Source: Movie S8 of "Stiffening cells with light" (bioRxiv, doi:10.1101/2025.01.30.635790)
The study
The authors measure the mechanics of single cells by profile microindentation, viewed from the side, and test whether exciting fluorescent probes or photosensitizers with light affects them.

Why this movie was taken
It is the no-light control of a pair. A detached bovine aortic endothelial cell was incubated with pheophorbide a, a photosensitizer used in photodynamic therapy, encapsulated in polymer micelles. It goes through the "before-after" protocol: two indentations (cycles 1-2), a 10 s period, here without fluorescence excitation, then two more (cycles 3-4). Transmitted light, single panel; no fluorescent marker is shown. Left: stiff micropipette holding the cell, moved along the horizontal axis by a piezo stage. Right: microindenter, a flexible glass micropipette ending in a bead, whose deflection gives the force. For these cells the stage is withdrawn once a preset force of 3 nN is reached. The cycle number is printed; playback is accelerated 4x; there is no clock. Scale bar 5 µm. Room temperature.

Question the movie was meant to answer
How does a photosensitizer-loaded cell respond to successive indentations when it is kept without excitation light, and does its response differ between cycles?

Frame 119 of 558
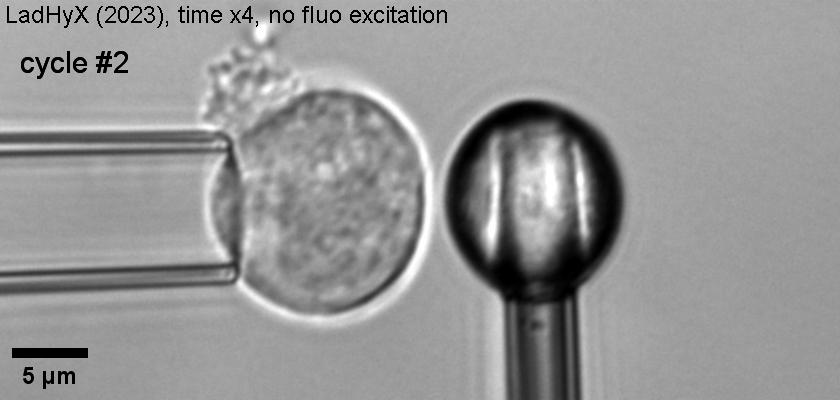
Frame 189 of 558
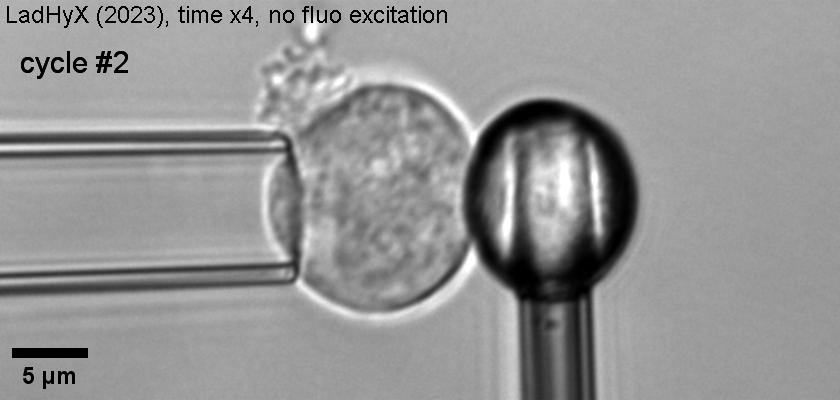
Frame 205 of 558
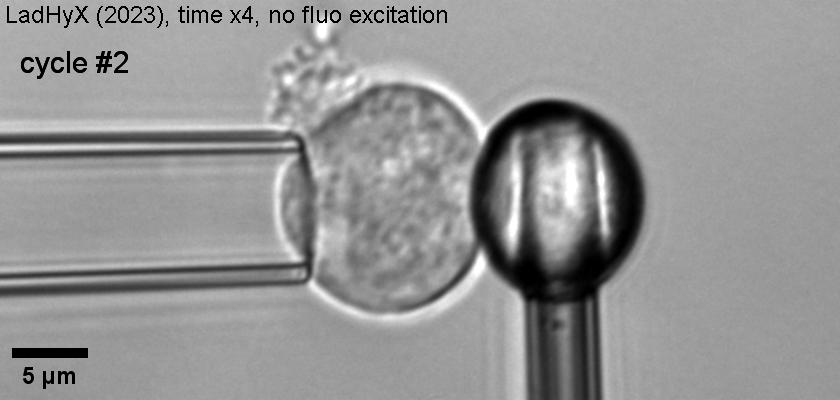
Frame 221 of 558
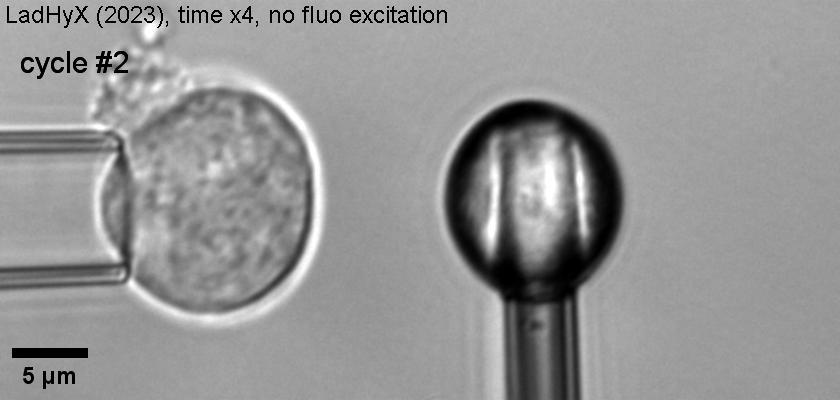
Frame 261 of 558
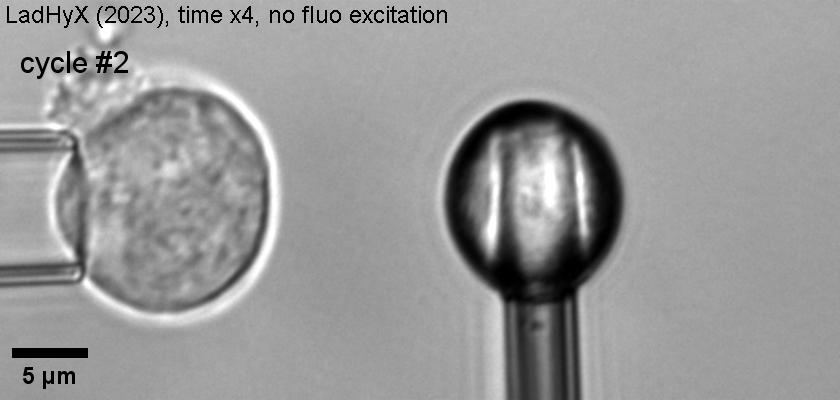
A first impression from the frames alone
The loaded, unexcited cell gives nearly the same load curve in cycles 2, 3 and 4, unlike its excited partner, which also stiffened before any excitation. Seen: at equal pipette position, bead deflection in cycles 2, 3 and 4 agrees to within a few hundredths of a micrometre. Deflection per unit shortening over the deeper half of the dent is 1.02, 1.03 and 0.96. Indentation, handling and unexcited pheophorbide a therefore cause no resolvable stiffening in this cell, and the 6% drop in cycle 4 is too small to interpret. From the earlier comparison with Movie S9: the partner cell went from 1.25 to 1.59 before its excitation, then to 1.87 and 2.10. The two cells differed by about 1.5-fold before the light step, so trend within a cell is informative but absolute stiffness is not. Inference: part of the excited cell's trend may have begun before excitation. The stable response also gives no sign of an active mechanical response to poking over these four cycles.

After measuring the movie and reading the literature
Unlit control cell keeps its stiffness when poked
In one movie pair, a photosensitizer-loaded cell kept unlit resists poking about equally each time, while its lit partner was already stiffening before the light, as the paper reports for cells on average.

What could not be tested comes first: there is one cell per condition, S8 gives no usable deep curve for cycle 1, raw forces are not available, and S4 was not measured. Population claims therefore rest on the paper, not on these movies.

In S8, an endothelial cell loaded with encapsulated pheophorbide a and kept unlit, bead deflection at equal pipette position agrees within about 0.04 µm over cycles 2-4, and deep slopes are 0.98, 1.01 and 0.97. This confirms the reader in 1 of 1 unlit pheophorbide cells. It is not a perfect match: with a free contact point cycle 4 is 13% softer than cycle 3 over the full curve and 28% softer in the shallow part, because contact comes earlier and the toe is longer. None of these changes is a sustained stiffening. Cycle 1, where usable, matches cycle 2 in range-matched fits. Simulated changes of 6-32% are recovered, but only against random noise.

In S9 the same fit gives 0.858, 1.143, 1.395 and 1.734: x1.33 before light, x1.22 across it, x1.24 after. By deep slope the pre-light rise is 17%, less than the reader's 27%. The cell also shifted 0.66 µm vertically between cycles 1 and 2, a confound that geometry alone does not explain but a new contact patch might.

The wider interpretation is only partly supported. One cell cannot show that poking and unexcited drug cause no stiffening; the paper finds +32% from cycle 1 to 2 for this condition in 39 cells and an after/before ratio of 1.2 unlit. The unlit T cell of S3 goes +24%, -23%, +32%, so flatness repeats in 0 of 1 other controls; pre-light stiffening appears in 1 of 2 excited cells. Consecutive measurements by this technique scatter with SD 0.2, so S8 and S9 may differ by little more than scatter and cell variety. Passive curves cannot exclude an active response; the authors argue for a passive cause from actin inhibitors.

The reader's main inference, that some of the excited trend began before light, is already quantified in the source. What is left as new is two cells' numbers and a caution: S9's light step is no larger than its neighbours and is below the 42% average for UV without dye, so that example alone does not demonstrate a drug-and-light effect. In Fig. 7C the UV arm also starts stiffer, and the text's 'much stronger' encapsulated effect does not match 1.6 against 4.1. The excited T cell of S3, up 4.8-fold at the light, argues against extending the caution to other dyes.

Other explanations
1. Measurement scatter alone explains the 1-to-2 difference between the cells. For: SD 0.2 per measurement, so a 33% step is little more than one SD of a difference. Against: S9 rises at 3 of 3 steps. About 15%. 2. S9 pre-light rise due to re-alignment. For: 0.66 µm vertical shift between cycles 1 and 2. Against: the change of axis alters force by about 0.2% for spheres and stiffening goes on without a shift; a different contact patch is untested. About 15%. 3. S8 unloaded or poorly loaded. No dye signal is shown, so untestable; unloaded BAECs also stiffen by 11%. About 10%. 4. S8 preconditioned by the cycle 1 jump. For: flat bead after it. Against: missing frames would also give a jump, and shallow cycle 1, before it, already matched cycle 2. About 10%. 5. Slippage into the pipette masks stiffening in S8. For: aspirated tongue rests 0.13 µm deeper by cycle 4. Against: its excursion under load fell from 0.17 to 0.13 µm. About 7%. 6. Transmitted light excites the drug. For: S9 rises before UV. Against: S8, imaged likewise, did not. About 3%. Shares overlap.

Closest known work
Nearest: the source preprint 10.1101/2025.01.30.635790 (opened). Same cells, drug and protocol; it already reports pre-light stiffening and the unlit control as group statistics. Left as new: only these two cells' cycle-by-cycle numbers. PMC4746699 (opened, passages): profile microindentation of adherent endothelial cells; consecutive measurements scatter with SD 0.2; no photosensitizer. PMC6632168 (opened, passages): repeated indentation of keratinocytes at one place; stiffening there follows substrate stretch. PMC3874004 (abstract only): photosensitizer activation changes intracellular viscosity slightly and depolymerizes microtubules; needs light. PMC11591579 (abstract only): membrane microviscosity in photodynamic treatment.

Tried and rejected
S8 cycle 1 deep half: rejected because of the pipette jump; the 0.3-1.1 µm shortening there came out negative. S9 frames 193-290 as cycle 3: rejected from the stage trace. A check returned nothing and was redone. S3 excited cycle 4: tracking failed near the peak, fit discarded; S3 pixel scale assumed, so only ratios are used. Claim that a 10% change must have been visible: narrowed, since the simulation covers random noise only and shallow and full fits disagree in cycle 4. Pull-off dips on withdrawal are deeper in S9 cycles 3-4 (-0.52, -0.62 µm) than 1-2 (-0.41, -0.22) and steady in S8 (-0.20 to -0.26): noted, not pursued.

